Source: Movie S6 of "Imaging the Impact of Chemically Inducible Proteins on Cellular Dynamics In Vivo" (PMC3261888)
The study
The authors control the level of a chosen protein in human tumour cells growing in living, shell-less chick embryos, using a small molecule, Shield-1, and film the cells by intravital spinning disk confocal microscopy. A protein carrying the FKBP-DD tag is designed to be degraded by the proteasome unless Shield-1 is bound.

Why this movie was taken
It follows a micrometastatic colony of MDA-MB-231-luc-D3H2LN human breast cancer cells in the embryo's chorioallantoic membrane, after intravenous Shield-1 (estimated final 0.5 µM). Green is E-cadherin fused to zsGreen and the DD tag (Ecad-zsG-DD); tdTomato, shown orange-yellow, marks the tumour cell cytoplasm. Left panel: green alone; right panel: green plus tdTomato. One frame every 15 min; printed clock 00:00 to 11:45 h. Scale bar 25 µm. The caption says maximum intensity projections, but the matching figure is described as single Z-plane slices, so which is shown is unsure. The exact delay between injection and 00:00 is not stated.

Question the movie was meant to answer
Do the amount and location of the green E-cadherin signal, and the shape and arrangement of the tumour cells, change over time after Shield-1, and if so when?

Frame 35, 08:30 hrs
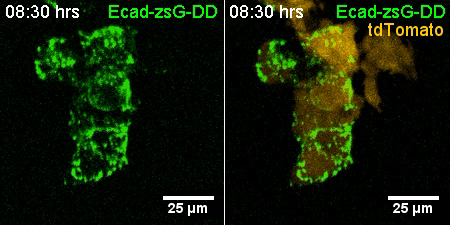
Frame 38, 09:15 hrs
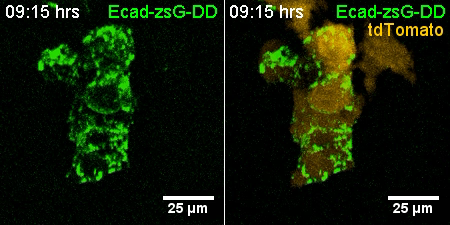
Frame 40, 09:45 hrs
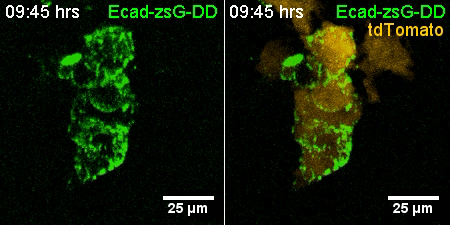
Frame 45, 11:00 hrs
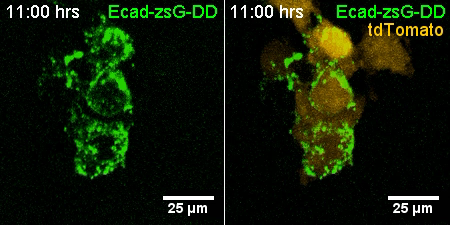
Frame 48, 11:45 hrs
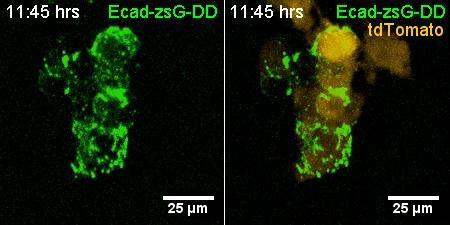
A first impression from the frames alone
An E-cadherin-rimmed, tdTomato-bright body sits inside a dimmer, E-cadherin-poor collar, becomes a teardrop, then shrinks under a thick cap: possible cell-in-cell invasion. Seen: from 08:00 an oval with brighter tdTomato than its surroundings carries a thin fusion-protein rim. Dimmer tdTomato flanks it on both sides and beneath, and the outer edges of that collar carry few spots. By 11:00-11:15 the rim is an almost closed teardrop with its neck toward the brightest cell, thickest on the outer shoulder. At 11:45 the body is smaller, with a thick cap on the side where the neck was. Known: E-cadherin expression can induce entosis in breast tumour lines that lacked it, and the invading cell often shows a rear contractile cap. Inference: one cell may be pushing into its neighbour. The brighter tdTomato argues against a nucleus. Mitotic rounding, simple overlap in depth, or tilt remain possible.

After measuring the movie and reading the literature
Outlined tumour cell: not shown inside another
In one tumour colony, a cell outlined by E-cadherin and nestled against a dimmer neighbour changes within 15 minutes into two similar lobes with bright E-cadherin between them, which could be a division or a shift in depth but does not show one cell entering another.

First, what could not be shown. There is no DNA label and no z-stack, so neither division nor cell-in-cell invasion can be proved. The one test for a chromosome plate, a dim band across the cell, failed its control: 8 of 189 other cell-frames score as high. A second daughter could not be followed into Movie S7.

The structure itself is real, in one cell of one colony. An oval cell with an E-cadherin rim has brighter tdTomato than the material to its left, right and below (about 104 versus 71, 44 and 68 at 08:00). A fainter rimmed oval sits there from about 02:00-03:00; what grows is the tdTomato contrast. The collar is open on the side facing the brightest cell. At 11:00-11:30 the outline is a clean teardrop.

At 11:45 the pattern changes. The first reader saw the body shrink under a cap. There is also a second lobe above the cap, similar in brightness (103 versus 109) and size (616 versus 750 pixels). Green correlation drops to 0.06, the lowest of 47 frame pairs, while the end cell does not move. Just before, the rim-bounded area had risen to about 1200 px2, and in S7 the bright body stays at 570-681 px2 in 6 of 6 frames. I lean to rounding and division, about 48%.

Several measurements go against this. By tdTomato threshold the body does not enlarge, and the area below row 90 hardly changes at 11:45 (781 to 790). Bright material lay above the body earlier. S7 opens with one obvious body and a dimmer gap above. Overlap or local depth change is nearly as likely, about 40%.

Cell-in-cell invasion is weakly supported. The paper's 12 h panel, described as a single plane, does show dimmer cytoplasm flanking the capped body, and this line can form such structures when E-cadherin is restored. But the collar is not closed, and in S7 the body stays brighter than the collar in 9 of 9 measured frames and ends beside it. Mitosis can trigger entosis, yet no engulfed daughter is seen.

No independent repeat was found in 4 opened movies. Fig 7C prints the 12 h state, arrowed only as a junction; the text does not describe the body, its collar or a division. Nothing new is established. A z-stack with a chromosome label would settle it.

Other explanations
1. Overlap, tilt or local depth change without division, about 40%. For: upper bright zone before and after; lower tdTomato area unchanged at frame 48; one body in S7; slice or projection uncertain. Against: only this region changes at frame 48, and the smaller body lasts.
2. Cell-in-cell invasion, started or abandoned, about 7%. For: Fig 7C, described as single plane, shows dimmer tdTomato on both sides and below the capped body at 12 h; teardrop and cap; this line can do it when E-cadherin is restored. Against: collar open on one side; in S7 the body stays brighter than the collar in 9 of 9 frames measured (187-200 versus 104-121) and ends beside the spread collar cell; no engulfing vacuole or death seen. Test needed, host cytoplasm above and below in a z-stack, cannot be run.
3. Mitotic entosis, about 3%: fits rounding plus collar; no engulfed daughter seen.
4. Nuclear or ER envelope of one cell, about 2%: tdTomato inside is brighter than outside, and the rim meets the outer membrane on the right.
5. Splice or whole-field drift: rejected.

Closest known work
Nearest opened: PMC4648412 (passage). It states that MDA-MB-231 lacks E- and P-cadherin and that re-expressing either was enough to induce entotic cell-in-cell structures. Same line and manipulation; here no internalisation is shown.
PMC5505699 (opened, passages): mitotic rounding can drive entosis, and mitosis correlates with cell-in-cell structures in human breast tumours. Same rounding beside a neighbour; no engulfed daughter here.
PMC2656544 (abstract only): E-cadherin in MDA-MB-231 increases aggregation and epithelial shape.
PMC5216124 (abstract only): E-cadherin guides division orientation; untested here.
One search for live in vivo entosis found no match. What is left as new: nothing established.

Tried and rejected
Drift, refocus of the whole field, or splice at frame 48: rejected. Rigid displacement of the body: no shift up to 15 px restores the match. Dim band as a chromosome plate: first test inconclusive, central test suggestive, wider control showed it is not specific, 8 of 189, so dropped as support. Growth by tdTomato threshold: not seen. Automatic rim area at frame 48: invalid, centre lies on the bar. Second daughter in S7: not resolved. No known division was available as a positive control. S4 as a second case: its rounded cell bulges outward.

